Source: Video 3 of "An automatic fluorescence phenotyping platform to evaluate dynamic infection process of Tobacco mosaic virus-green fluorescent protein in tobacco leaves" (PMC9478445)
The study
The authors build a low-cost darkroom platform with a digital camera, UV lamps and white lamps to follow Tobacco mosaic virus carrying GFP (TMV-GFP) in leaves of living Nicotiana tabacum, wild-type SR1 and four RNA interference lines. Agrobacterium carrying TMV-GFP is injected with a needleless syringe from the underside of leaves of 4-week-old plants.

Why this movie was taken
To test the platform by comparing two kinds of image of the same inoculated leaf. Left: ordinary colour (RGB) image under white lamps. Right: fluorescence image under UV lamps, where green reports GFP expressed from the virus. The leaf is fixed on a black stage with small magnets. Plants were moved to the platform two days after inoculation and imaged automatically every hour for 7 days. Printed labels run from Day one to Day seven, probably counted from the start of imaging. The plant line is not stated; there is no scale bar.

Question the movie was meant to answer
What, if anything, changes in the leaf over the days in each type of image, where and when?

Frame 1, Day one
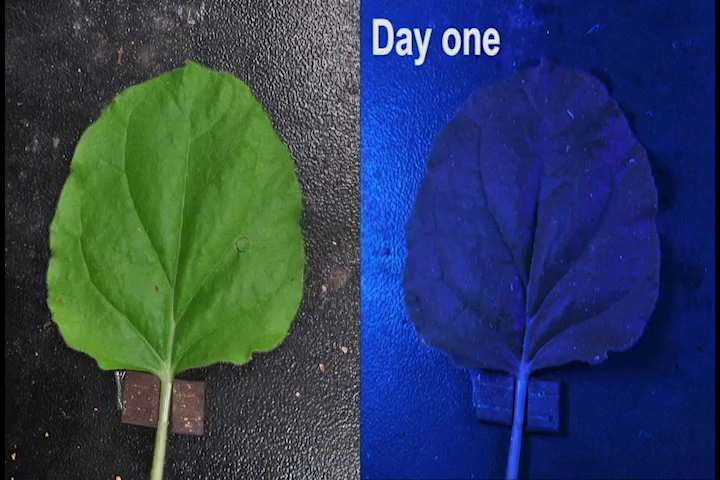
This tobacco leaf is about two days past inoculation and still looks healthy, with no GFP detectable above background at this scale. The mesophyll of the blade supplies the cells a virus can multiply in, and the midrib and branching side veins carry the phloem that can export it through the petiole.

From other work, Agrobacterium transfers a DNA copy of the viral genome into mesophyll cells, and the plant nucleus transcribes it into infectious RNA. The viral replicase then copies that RNA in the cytoplasm, and movement protein opens plasmodesmata so infection passes from cell to cell. GFP is made from the replicating virus, so it marks cells where viral genes are expressed, while RNA silencing works against it.

The movie asks when and where that expression becomes visible, and whether ordinary colour shows any symptom alongside it.

Under white light the blade is evenly pigmented, without obvious yellowing or spreading necrosis. A small ring between side veins on one half is probably the imprint of the syringe, and so the likely entry site. Under UV no GFP patch stands out there or elsewhere; the paler petiole and veins probably show reflected lamp light or wall autofluorescence. Infection may already be under way in too few cells, or with too little GFP, for this camera.

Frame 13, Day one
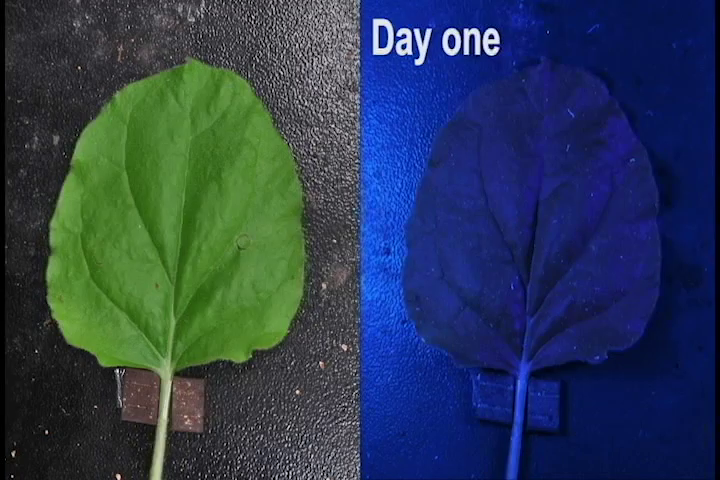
The leaf shows no visible step in infection over these hours of Day one: no GFP patch rises above background at the ringed site or along the veins, and the blade stays evenly pigmented and flat, with no new yellowing, necrosis or wilting. The slight darkening of the blade under UV is shared by the stage around it, so it reflects illumination or exposure rather than a change in leaf fluorescence.

This tells us that any GFP made so far remains below what this camera can detect, not that the virus is idle. In other agroinfected leaves, early replication is confined to scattered cells, and each must build up viral RNA and then GFP before neighbouring infected cells merge into a visible patch. The same lag is probably running here, perhaps lengthened by RNA silencing, though a failed inoculation would look identical at this stage.

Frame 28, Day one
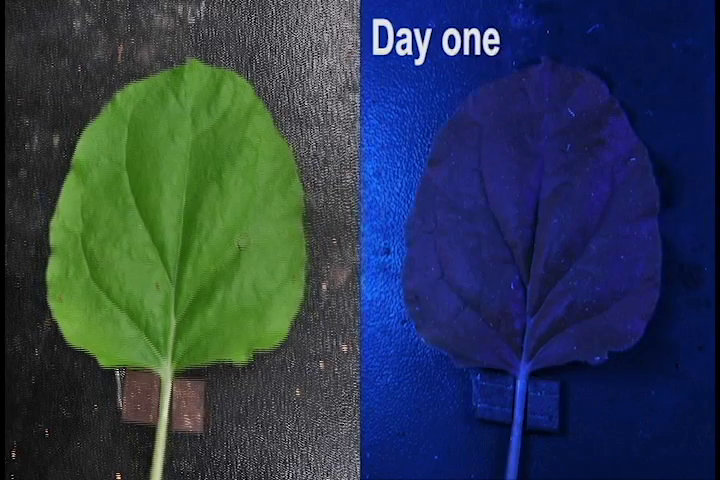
The leaf is still in the silent phase of infection. No GFP rises above background at the ringed entry site, along the veins or in the petiole, and the mesophyll keeps its even pigment, with no mosaic, yellowing or wilting. The ring looks fainter only because the current image is mixed from two slightly offset exposures, so it does not show healing. A very faint similar mark on the opposite half of the blade may be a second injection site, worth watching for GFP.

Under UV the blade, unlike the stage, has become slightly redder. Chlorophyll is known to fluoresce red under UV, but the white-light image of the blade reddens in the same single step, and a change in UV-excited emission could not do that. Shared colour handling of the two images is the better explanation, so the shift reports neither chlorophyll nor virus. A few tiny brown flecks on the blade do not spread, which fits minor local damage better than a growing lesion.

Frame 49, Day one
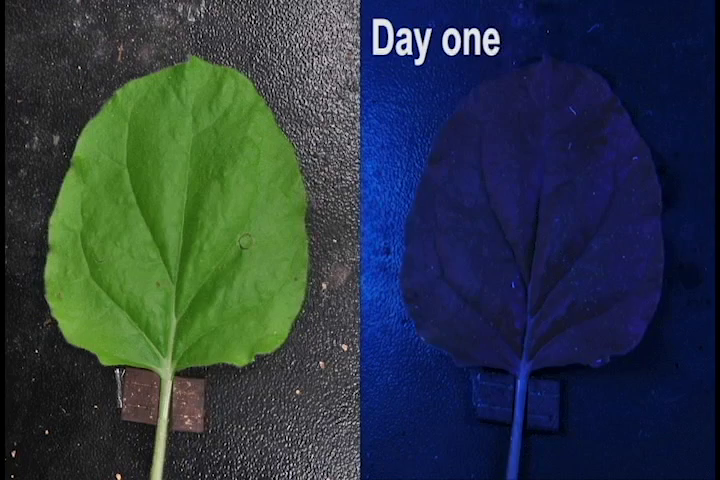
The leaf still shows no sign of infection: no GFP rises above background at the ringed site, at the possible second site or along the veins, and the mesophyll keeps its even pigment. The ring is sharp again and unchanged in size, with no pale or brown halo, so the tissue there is neither collapsing nor visibly reacting. Any viral expression remains below detection.

The blade does appear slightly broader, by roughly 2%, in both the white-light and UV images, while the stage marks stay in place. In young tobacco leaves, turgor drives cell-wall extension, so continued growth is a likely cause, but a blade relaxing flatter on the stage would look the same. Either way, the leaf is holding its water and not wilting.

The blade has dimmed under UV together with the stage, so this is a drop in lighting or exposure and says nothing about leaf fluorescence.

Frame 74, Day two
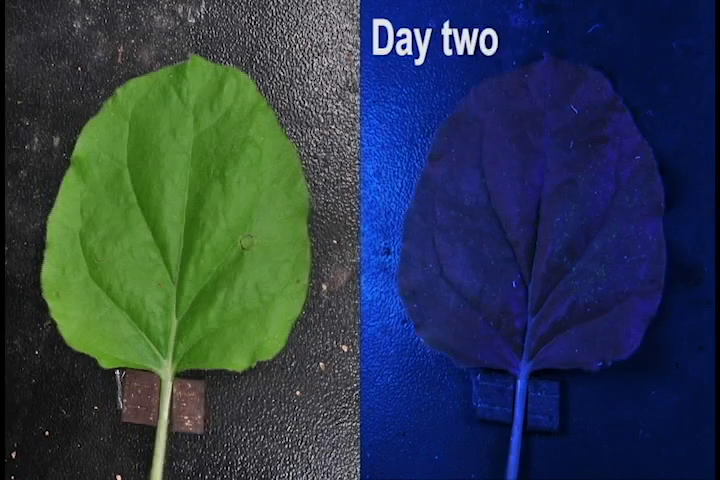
The virus is probably just becoming visible: toward the end of Day one and into Day two, faint pinpoint signals consistent with GFP appear in the half-blade around the ringed site, with no comparable cluster on the opposite half. They persist from image to image and are scattered rather than merged, as expected if separate mesophyll cells or small groups received viral DNA from Agrobacterium and have each built up enough replicating RNA to make detectable GFP. Because the UV illumination also brightened, it may have helped reveal them, so the exact onset is uncertain; their restriction to the ringed half argues against lighting alone. There is no sign yet of spread along the veins or into the petiole.

The same mesophyll stays evenly pigmented under white light, so viral expression, if confirmed, precedes any visible symptom. The blade margins have moved outward by another 2% or so while the stage marks stay fixed, supporting continued turgor-driven growth, although flattening remains possible.

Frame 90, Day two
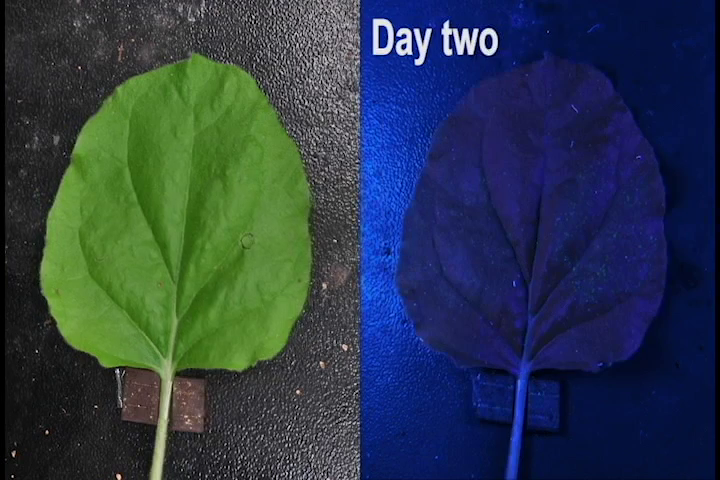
The virus is now building up in the ringed half of the leaf. Over Day two the GFP specks there become brighter and more numerous while the stage under UV stays the same or dims slightly, so lamp brightening no longer explains them, which strengthens the earlier tentative reading.

The specks lie well beyond the ring, from near the basal side vein up toward the tip, yet remain separate. That scatter probably maps where the injected Agrobacterium suspension flowed through the mesophyll's air spaces, with many cells starting infection independently. Rising viral RNA and GFP within each focus would explain the gradual increase. Cell-to-cell movement through plasmodesmata may have begun, but individual foci are too small here to show enlargement.

The opposite half, including its faint mark, shows no comparable cluster, and no GFP trail follows the midrib or petiole. Under white light the same tissue stays evenly pigmented and turgid, so viral expression is running ahead of any visible symptom.

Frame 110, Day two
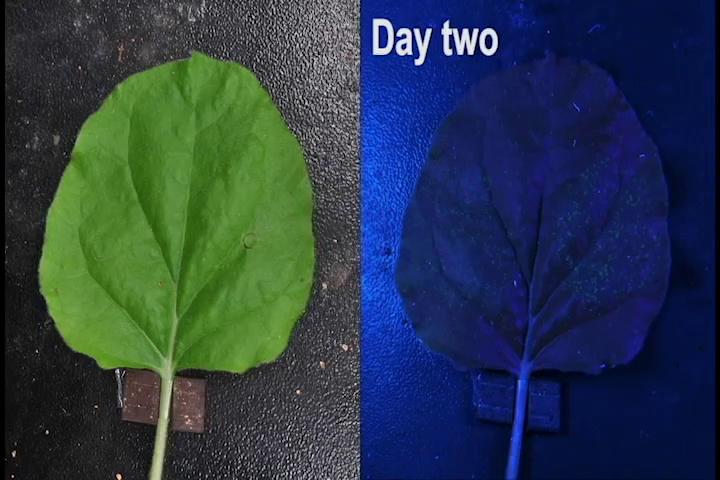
The opposite half of the leaf now probably carries infection too: faint GFP specks emerge there in the second part of this interval, scattered between the side veins around the faint mark, and persist to the current image. This supports that mark as a second injection site and updates the earlier notes, which found no cluster on that half. The blade's background tint under UV shifted at about the same time, so the onset may partly reflect improved contrast.

In the ringed half, the foci keep brightening and more cross the detection threshold, as expected if viral RNA and GFP are still accumulating. The weaker half probably received fewer bacteria or began replication later. Spread from the ringed half is less likely, since no GFP trail crosses the midrib or follows the veins and petiole.

The mesophyll remains evenly pigmented without necrosis, while the margin beside the ring edges outward another 1% or so, so infection has not visibly stopped expansion.

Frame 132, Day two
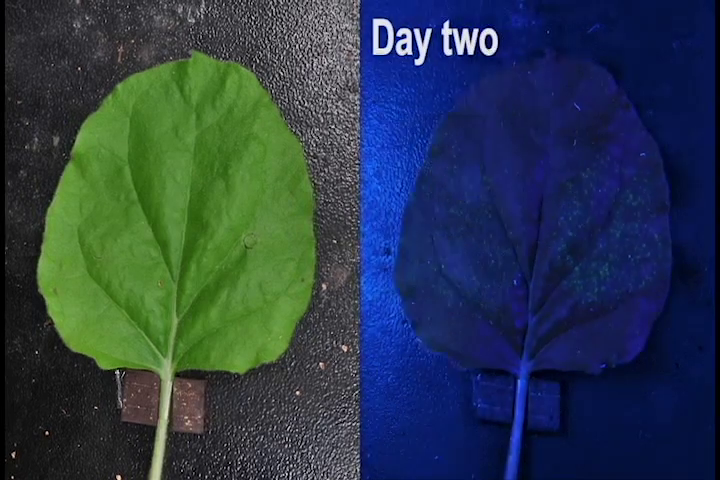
The virus keeps accumulating in the ringed half, where the GFP foci become brighter and denser on both sides of the main side vein. The UV light dims midway through the interval and then returns to its starting level, and the foci are clearly stronger at that same level than before, so the gain reflects more GFP per focus rather than lighting.

Some foci now look broader and closer together. Movement protein carrying viral RNA through plasmodesmata into neighbouring mesophyll cells would produce this, but the current UV image is also slightly softer, so local spread is not yet established. New foci appear within the already speckled area rather than along an advancing front, which fits late-detected primary infections better than long-range spread.

The opposite half keeps its weak, sparse foci, supporting the earlier reading of a second, less productive inoculation. No GFP trail marks the midrib or petiole. The blade stays evenly pigmented and its margins edge outward by about 1%, so the infected tissue still shows no visible cost.

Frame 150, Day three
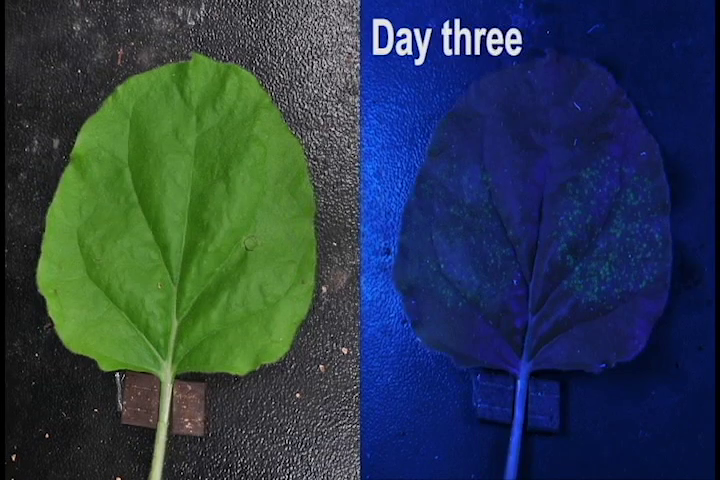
Infection is now clearly established in both halves of the leaf. In the opposite half, the faint specks of Day two brighten in place and are joined by others until they form a distinct, though fainter, GFP field. This firms up the reading of a second inoculation whose detectable expression lags behind the ringed half. There, foci also brighten and now resolve as separate dots, so the earlier closing-up was at least partly blur. A focus may already hold several infected cells, but enlargement is still unproven.

Large veins shape these fields only in part. The ringed field lies on both sides of the side vein that runs past the syringe ring, and the opposite field on both sides of its lower side vein. But the opposite field ends along the next side vein toward the midrib, with hardly a focus beyond it, and the strips flanking the midrib are almost free of foci. The injected suspension probably filled air spaces around each entry point and leaked past some veins but little past others, so the pattern still records delivery more than viral travel. No GFP trail enters the midrib or petiole.

The mesophyll stays evenly pigmented and turgid, but its margins barely move, so expansion may be slowing, with no evidence yet that the virus is responsible.

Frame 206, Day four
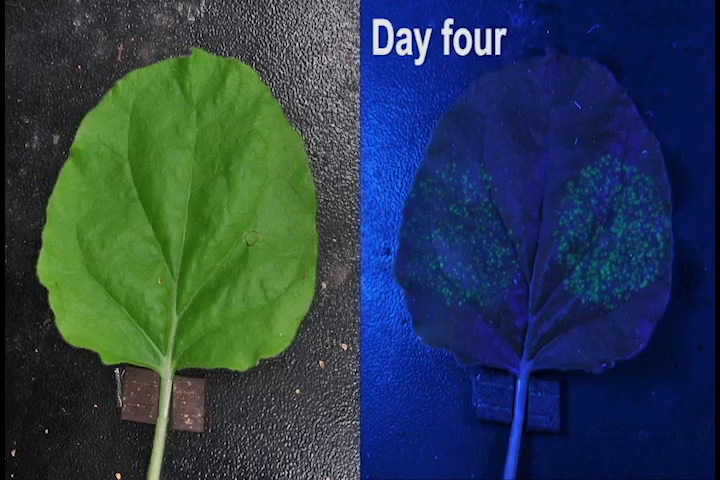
The virus is now probably spreading from cell to cell within each focus. Across Day three the GFP dots brighten steadily, and in the ringed half they grow from pinpoints into small discs, some of which begin to touch. Stage lighting and sharpness under UV are similar at both ends, so this strengthens the enlargement left unproven earlier, although brighter GFP alone can make a dot look wider. Movement protein carrying viral RNA through plasmodesmata into adjacent mesophyll cells, each then making GFP, would produce such discs.

The opposite half also strengthens, most of all toward Day four, but its dots stay finer and it does not catch up: the ringed half gains more, as expected if its infections started earlier. Both fields keep nearly the same outer limits, so the virus is filling in the inoculated zones, with no GFP trail in the midrib or petiole.

Any silencing is not stopping this increase. The mesophyll remains evenly pigmented and turgid, and the blade barely expands.

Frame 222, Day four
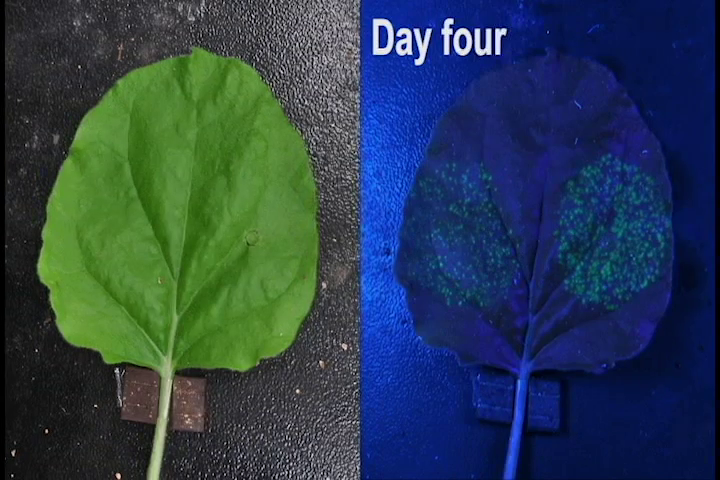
The virus continues the local filling-in seen on Day three, by a modest step. In the ringed half the GFP discs become slightly brighter and broader, and the dark gaps between neighbours narrow, while foci in the opposite half also strengthen but stay more widely spaced. This fits continued movement through plasmodesmata from many separate starting cells, with more GFP accumulating in cells already infected. The discs still do not form a continuous sheet, and neither field's outer edge clearly advances, so any cell-to-cell spread covers only a short distance in this time. No GFP trail appears in the midrib or petiole.

The infected mesophyll stays turgid, with no necrosis around the foci; a brief tint shift across the whole blade reverses, so it is not a pigment symptom. In tobacco carrying the N resistance gene, TMV is known to trigger local cell death within days. SR1 lacks that gene, which probably explains why infected cells survive and keep making GFP here.

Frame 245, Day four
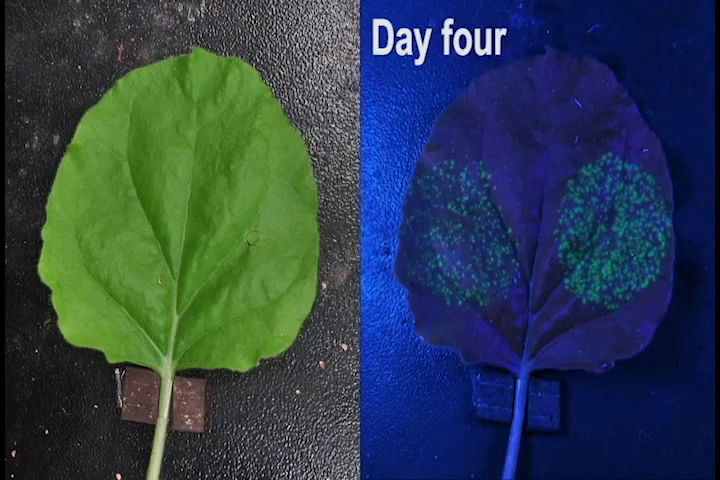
The virus keeps raising its output, chiefly in the ringed half, where the GFP signal climbs by about a third; foci in the opposite half gain roughly half as much. The whole blade's UV tint reddens during the interval, but its GFP-free tissue gains no green, so the increase is viral GFP. The discs keep their positions and broaden slightly, so neighbours lie closer together, while neither field's outer edge moves.

From other work, reported times for TMV to reach the next cell range from 2-4 h to 17-36 h [PMC11861069]. A step of one or two cells around each focus would be hard to resolve here, so the rise probably combines short-range spread with more GFP in cells already infected. Any RNA silencing is not halting it.

The midrib and petiole still lack GFP, but this does not rule out phloem export: virus passing through few vein cells could be too dim, and the young leaves it would reach are out of view. The infected mesophyll remains turgid and evenly pigmented, and the syringe ring is unchanged.

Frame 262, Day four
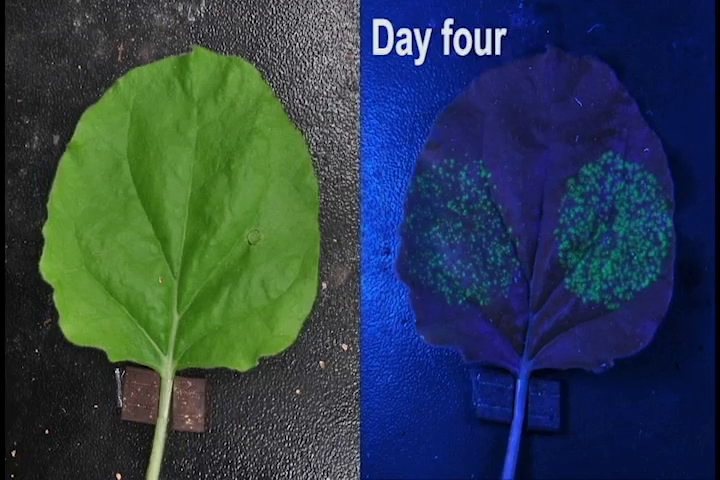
The infection gains only slightly over this short interval. GFP in the ringed half rises by a little over a tenth, and the opposite half by less, with foci keeping their positions and spacing. GFP is a stable protein that remains after it is made, so a small rise shows continued production somewhere but cannot tell spread to new cells from accumulation in old ones.

The opposite half offers a useful test: its foci line up along the side vein nearest the midrib, and only a few lie just across it, all close to the vein. Some of these were already faintly present on Day three, so suspension that leaked past the vein probably seeded them; passage through the bundle sheath and other vein cells, which viruses can enter [PMC3662875], is also possible. Either way the vein is a strong but incomplete boundary.

The blade stays turgid and evenly pigmented. Its two side margins shift slightly in the same direction under white light, so the leaf moved a little rather than expanded.

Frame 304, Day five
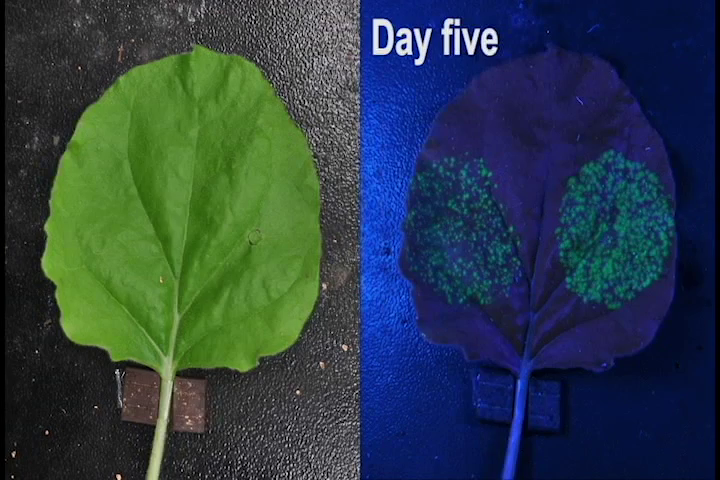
The virus continues its local gain. In the ringed half, GFP discs fill in gradually into Day five until many touch and the dark gaps between them narrow. In the opposite half, foci brighten by about a fifth and broaden slightly but stay mostly separate. The foci keep their positions and the UV lighting ends slightly dimmer than it began, so lighting is not the cause. The small Day four step was therefore part of a steady rise, not the start of a lasting block by RNA silencing. Merging discs fit continued passage through plasmodesmata, and the ringed half closes its gaps first because its discs are already wider and more crowded.

Neither field clearly advances outward, and no GFP trail marks the midrib or petiole.

The mesophyll stays evenly pigmented. Early in the interval, the margin of the opposite half shifts inward by about 1% of blade width and then stays there, partly because the whole blade moves. Slight curling or water loss could contribute, but there is no wilting. The blade tip edges outward by about 1%, so slow expansion probably continues.

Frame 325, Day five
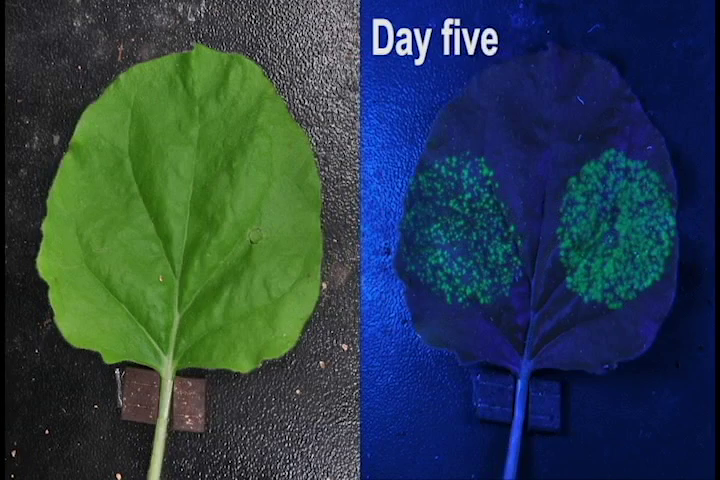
The virus makes one of its clearer gains in the opposite half, where GFP rises by about a third in place; the ringed half, already crowded, rises by about a sixth. The UV background changes tint early in the interval, but it loses red rather than gaining green and the GFP-free blade is no greener, so the gain is viral GFP. Flattening tissue may face the camera better and add a little. Short-range movement through plasmodesmata and accumulation in infected cells probably both contribute, with the opposite half following the ringed half after a lag. Few foci lie beyond the vein that borders the opposite field, no GFP appears in the midrib or petiole, and the infected mesophyll shows no yellowing or necrosis.

The opposite half's margin reverses its earlier inward shift, and the blade gradually regains about 2% of its width. The ring keeps its distance from the midrib, while the scalloped edge smooths out, so the margin is probably uncurling rather than the blade growing. Small changes in turgor, perhaps following the daily cycle of water use, could curl and flatten a thin margin this way. The earlier inward shift therefore looks like reversible curling, not lasting water loss or damage from the virus.

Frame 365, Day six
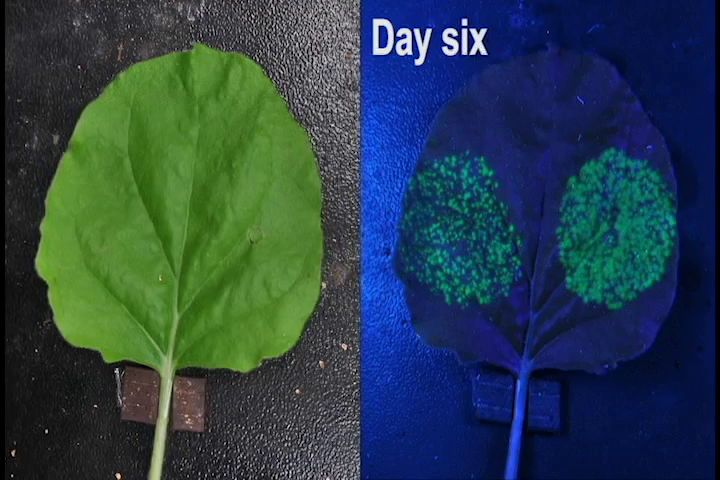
The virus makes a substantial local gain into Day six. GFP in the opposite half rises by about a third, its foci brightening and broadening in place until more neighbours touch, and in the ringed half by about a quarter. Stage lighting stays similar, so the gain probably reflects added GFP and short-range movement through plasmodesmata, with the opposite half following the ringed half toward filling in. There, discs were already crowded, so the gain shows mainly as brightness, with few uninfected gaps left to show spread.

The GFP-poor spot at the syringe ring is changing: its core now carries GFP approaching that of the surrounding field, leaving a dim band that matches the ring imprint. Cells inside the imprint therefore survived and now express the virus. Pressure under the syringe rim probably injured the cells of the band itself, although a crease that shades them could also dim it.

Both outer limits nearly hold, and no GFP appears in the midrib or petiole. The mesophyll stays evenly pigmented and turgid; the opposite margin shifts outward by about 1%, consistent with further uncurling.

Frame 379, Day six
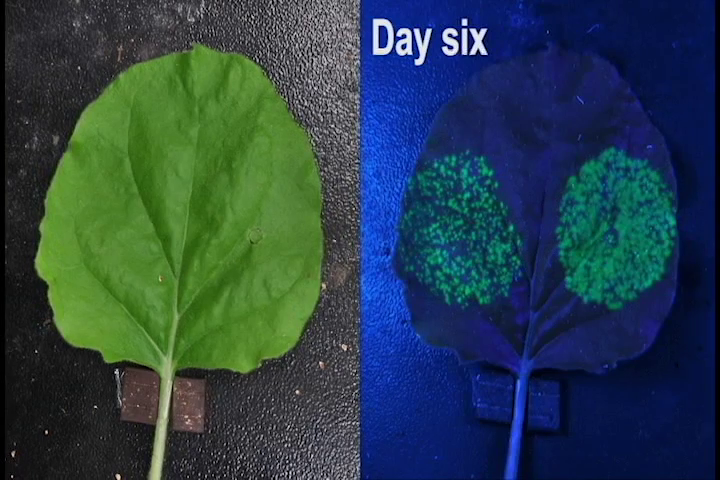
The virus gains a further tenth or so in GFP in both halves over this part of Day six. Lighting and tint under UV are the same at both ends, so the rise is real, though too small to show as an obvious change in pattern. Discs in the ringed half look slightly more merged, which fits virus entering the last uninfected mesophyll cells between them. Foci in the opposite half keep their positions and remain separable, and neither field's outer limit visibly moves.

The opposite field contains a GFP-poor patch near its middle. It may be that half's injection point, with cells injured by pressure, but uneven delivery of bacteria remains possible. Unlike the spot at the syringe ring, it has not gained a GFP-bright core.

The midrib and petiole still lack detectable GFP. The blade's outline and pigment hold steady under white light, without wilting, yellowing or necrosis.

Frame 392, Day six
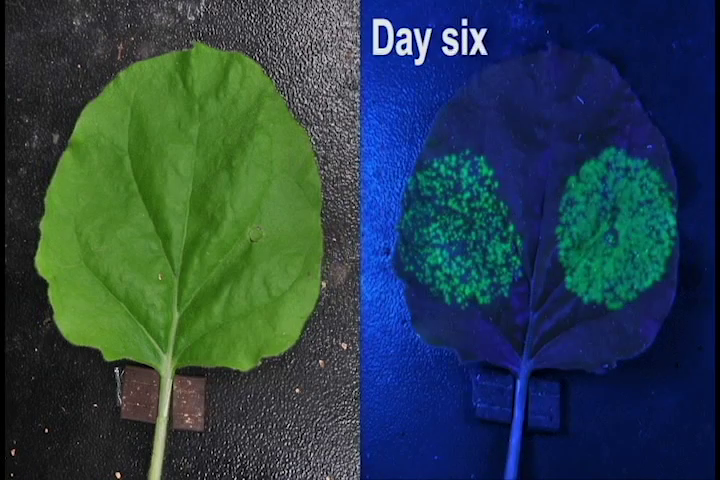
The virus continues its slow rise. The UV light dims midway and then returns to its earlier level, and the foci fade and return with it, but they come back about a tenth brighter in both halves than before the dip, so this is added GFP. In the ringed half the discs look marginally more continuous, which fits virus entering the last uninfected mesophyll cells between them. Foci in the opposite half keep their positions and gaps, and its central GFP-poor patch and the dim band at the syringe ring persist. Few foci lie beyond the side vein bordering the opposite field, and no visible trail enters the midrib or petiole.

The heavily infected mesophyll still looks as evenly pigmented and turgid as the GFP-free tissue beside it. In tobacco infected with the related tomato mosaic virus, plants were symptomless at 7 days, and the first chlorosis appeared after day 9 in the youngest leaves rather than the inoculated ones [PMC13565832]. This blade, now expanding only slowly, probably tolerates viral replication in the same way, so ordinary colour would miss the infection.

